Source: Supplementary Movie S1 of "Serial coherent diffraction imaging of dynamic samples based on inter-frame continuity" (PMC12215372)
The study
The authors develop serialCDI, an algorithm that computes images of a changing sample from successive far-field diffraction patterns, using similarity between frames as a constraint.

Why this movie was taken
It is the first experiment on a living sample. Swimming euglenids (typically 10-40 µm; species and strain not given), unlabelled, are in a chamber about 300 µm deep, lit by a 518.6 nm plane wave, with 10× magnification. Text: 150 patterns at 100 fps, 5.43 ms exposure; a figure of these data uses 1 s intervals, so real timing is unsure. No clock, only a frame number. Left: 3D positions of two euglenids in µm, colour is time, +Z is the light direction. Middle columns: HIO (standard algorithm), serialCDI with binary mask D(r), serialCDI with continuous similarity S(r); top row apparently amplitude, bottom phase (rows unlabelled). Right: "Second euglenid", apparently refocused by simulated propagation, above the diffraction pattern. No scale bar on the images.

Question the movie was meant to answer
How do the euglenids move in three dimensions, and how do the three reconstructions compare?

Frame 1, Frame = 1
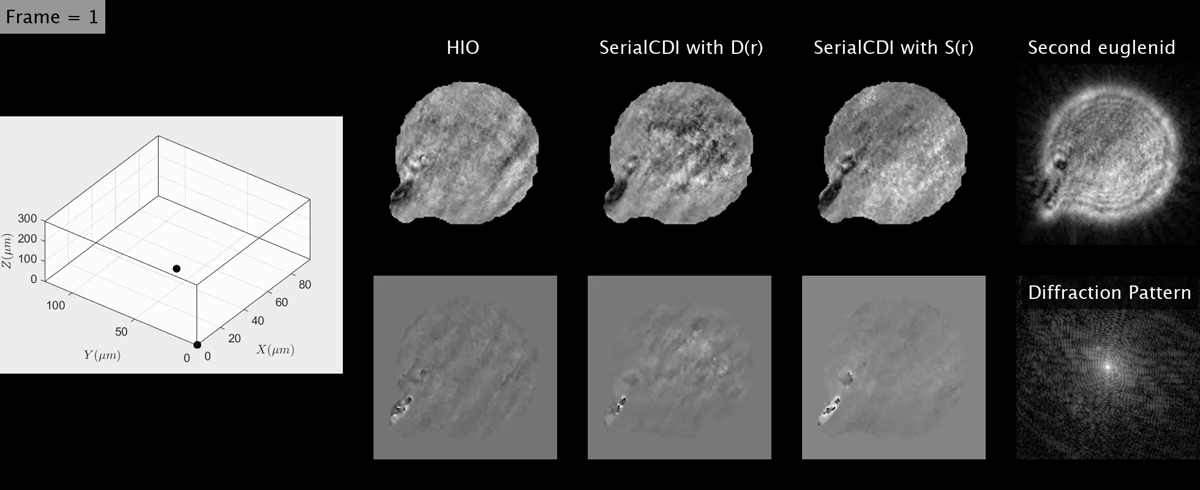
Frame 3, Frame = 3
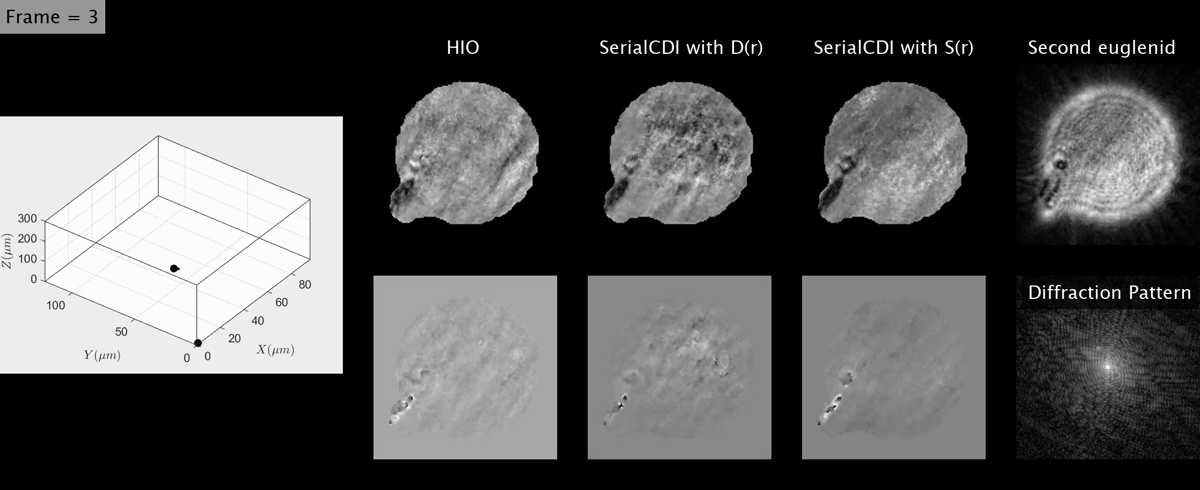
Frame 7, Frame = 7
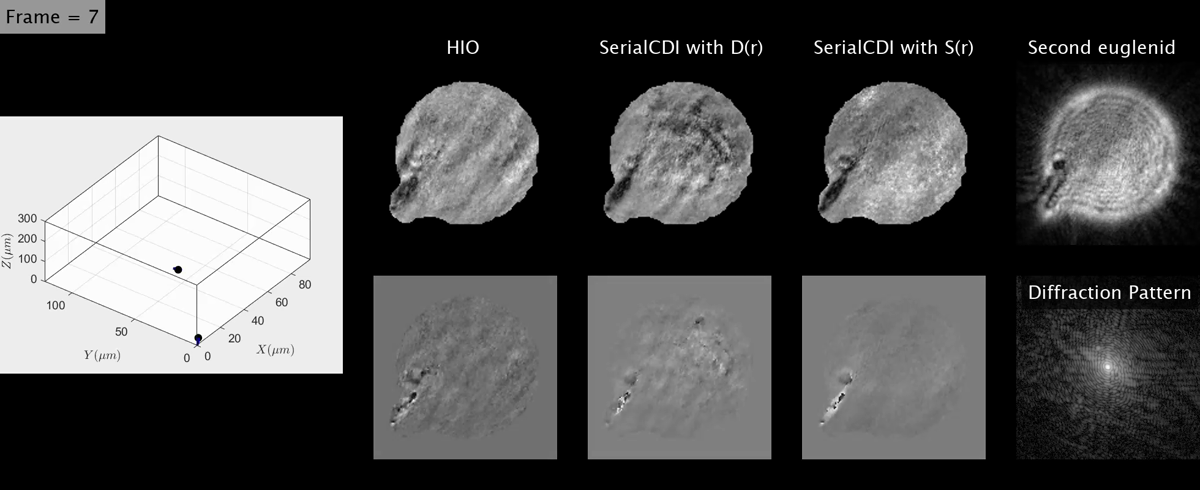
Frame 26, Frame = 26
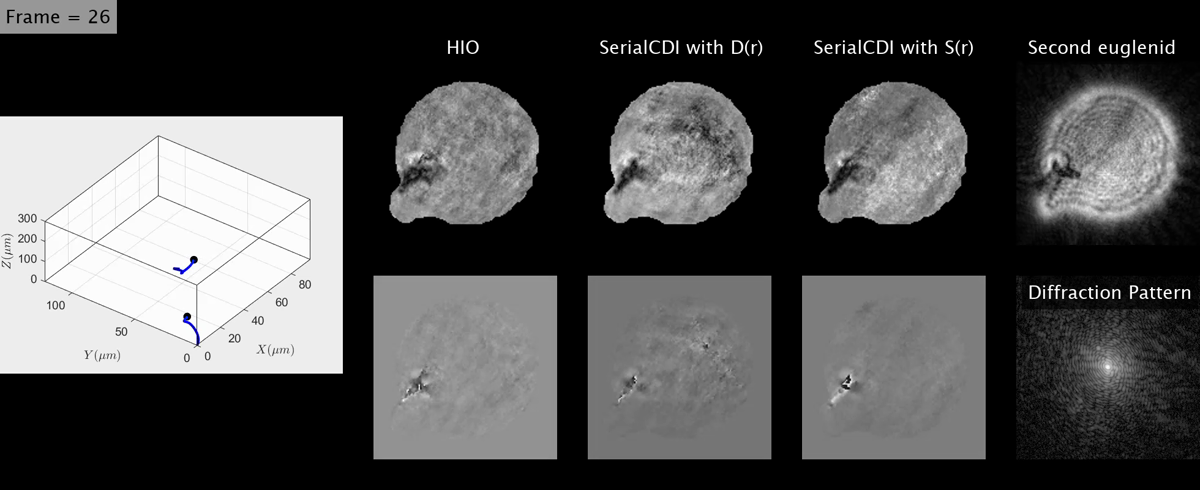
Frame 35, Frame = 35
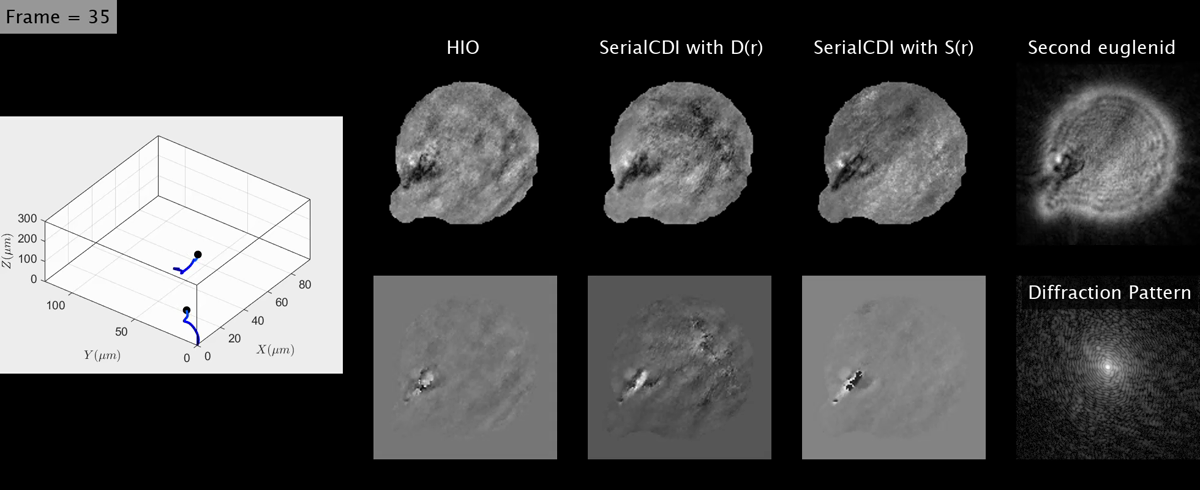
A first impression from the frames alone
Regular rocking of the first cell, about every 29 frames, with forward advance that seems to pulse in step with it. Seen: the narrow body is steepest near frames 17, 47, 77, 105 and 132 and leans most near 33, 61, 90 and 119, without rounding up. The track advances well during steepening (62-77, 92-104) and creeps near the deep leans (about 57-61 and 80-92). Known: Euglena rolls as it swims and can follow a helix. Inference: the rocking is the wobble of a rolling body. A pulsing projected speed could mean that the helix axis is tilted out of the image plane, so part of each turn runs along Z, or that thrust varies through each turn. At 100 fps the rhythm is about 3.4 Hz, faster than the roughly 1 Hz roll cited for E. gracilis, so it may be another species, another mode of motion, or wrong timing.

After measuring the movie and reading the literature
Swimming euglenid wobbles as on a corkscrew path
One swimming single-celled alga rocks 7-8 degrees to each side about every 29 movie frames while weaving sideways in step, as expected of an ordinary corkscrew swimmer; whether its forward speed truly pulses could not be settled.

What could not be settled comes first. The reader's key test, whether true 3D speed stays constant while projected speed pulses, cannot be run. Depth decoded from the plot rises or falls by tens of micrometres depending on the pixel scale assumed. The forward pulse also fails in my whole-movie image tracking, below the noise threshold and about 80 degrees out of phase with the plotted track.

The rocking itself is real, in one of the two cells of this movie. The first euglenid is steepest at frames 17, 46, 75, 106 and 134 and leans most at 31, 59, 89 and 120, swinging 7-8 degrees to each side. Each half of the movie gives 29-30.5 frames by itself. A stationary particle does not move with it. The second cell is turning and measurable only for frames 97-142; it is not in phase with the first, but may have a rhythm of its own. Movie S2, the only other movie with a swimming euglenid, repeats the rocking over about two cycles, with its debris still. Movie S3 has no cells.

A euglenid rolls as it swims and follows a corkscrew, turning its body once per turn of the path. Both rocking cells fit this: sideways speed follows body angle almost without delay, and projected length changes about a quarter cycle away from the angle, as when the axis sweeps a cone. The first cell's path radius and its advance of 0.57 body length per cycle are near published values; the S2 cell's 1.58 is not. Roll about the long axis is inferred, since no mark on the body is resolved.

The plotted track does pulse, and the reader's four windows hold in it. A helix tilted 30-37 degrees out of the image would explain both the length and the advance changes in the clean half, but the depth travel it needs cannot be checked. Measurement leakage and real thrust changes remain open.

The odd 3.4 Hz rate probably comes from the text. Fig 2's panels for 1-6 s match frames 25-150 by eye and Fig 3 spans 6 s, giving 25 frames per second and 0.85 Hz, near the 1 Hz roll reported for E. gracilis. The text's 100 fps conflicts; only the camera record can decide.

The paper already calls the paths helical without measuring them. This is known swimming behaviour, here given numbers for two cells.

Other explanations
1. The advance pulse is largely measurement: Z leaking into the plotted track, phase wraps and overlap in the images (about 25% of the pulse). For: trackers differ by about 80 deg in phase and the image tracker is below null. Against: PCA in the clean half also shows it, R2 0.70, two cycles.
2. Thrust or true speed varies once per turn (about 15% of the pulse). Not testable here: no usable Z, no flagellum.
3. Flat side-to-side yaw without rolling, as cause of the rocking (about 6%). Against: length in quadrature with angle in both cells, but length was usable in S1 for two cycles only.
4. Stage, light or display artefact (about 1%): static objects in S1 and S2.
5. Unusual 3.4 Hz motion (about 3%): rests on '100 fps' in the text; the paper's figures give 150 frames in 6 s. Frame matching was by eye, and the camera record was not available.

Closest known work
Nearest opened: PMC8075587 (passages read). Same: E. gracilis helix with one body rotation per turn, radius about 1.4 um, pitch about 0.7 body length; S1 cell agrees. Differs: known species, mostly flagellar imaging and model. S2 cell's longer pitch does not match.
PMC11588070 (passages read). Same: roll about 1 Hz, body about 50 x 10 um. Differs: speed about 50 um/s against about 25 um/s projected here on the 25/s clock.
PMC9986316 (passages read): treats short-time helical motion of E. gracilis as known and averages it out.
PMC7617974 (abstract only): helical rolling in Chlamydomonas.
Rossi et al. 2017, PMC5740643: direct measurement, not available.
Left as new: only the numbers for these two cells and the timing conflict.

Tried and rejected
Threshold and PCA merges objects in frames 20-75 and fails after 142. Amplitude tracking unreliable before frame 100. First S2 template tracker lost the cell early and hid the first lean; replaced by PCA. Z from marker plus image: scale-dependent, unusable. Half-period advance component absent, R2 0-0.1. The template tracker's advance peaks fall at scattered phases of the angle cycle. My earlier claim that the second cell lacks the rhythm is withdrawn: its window is too short.

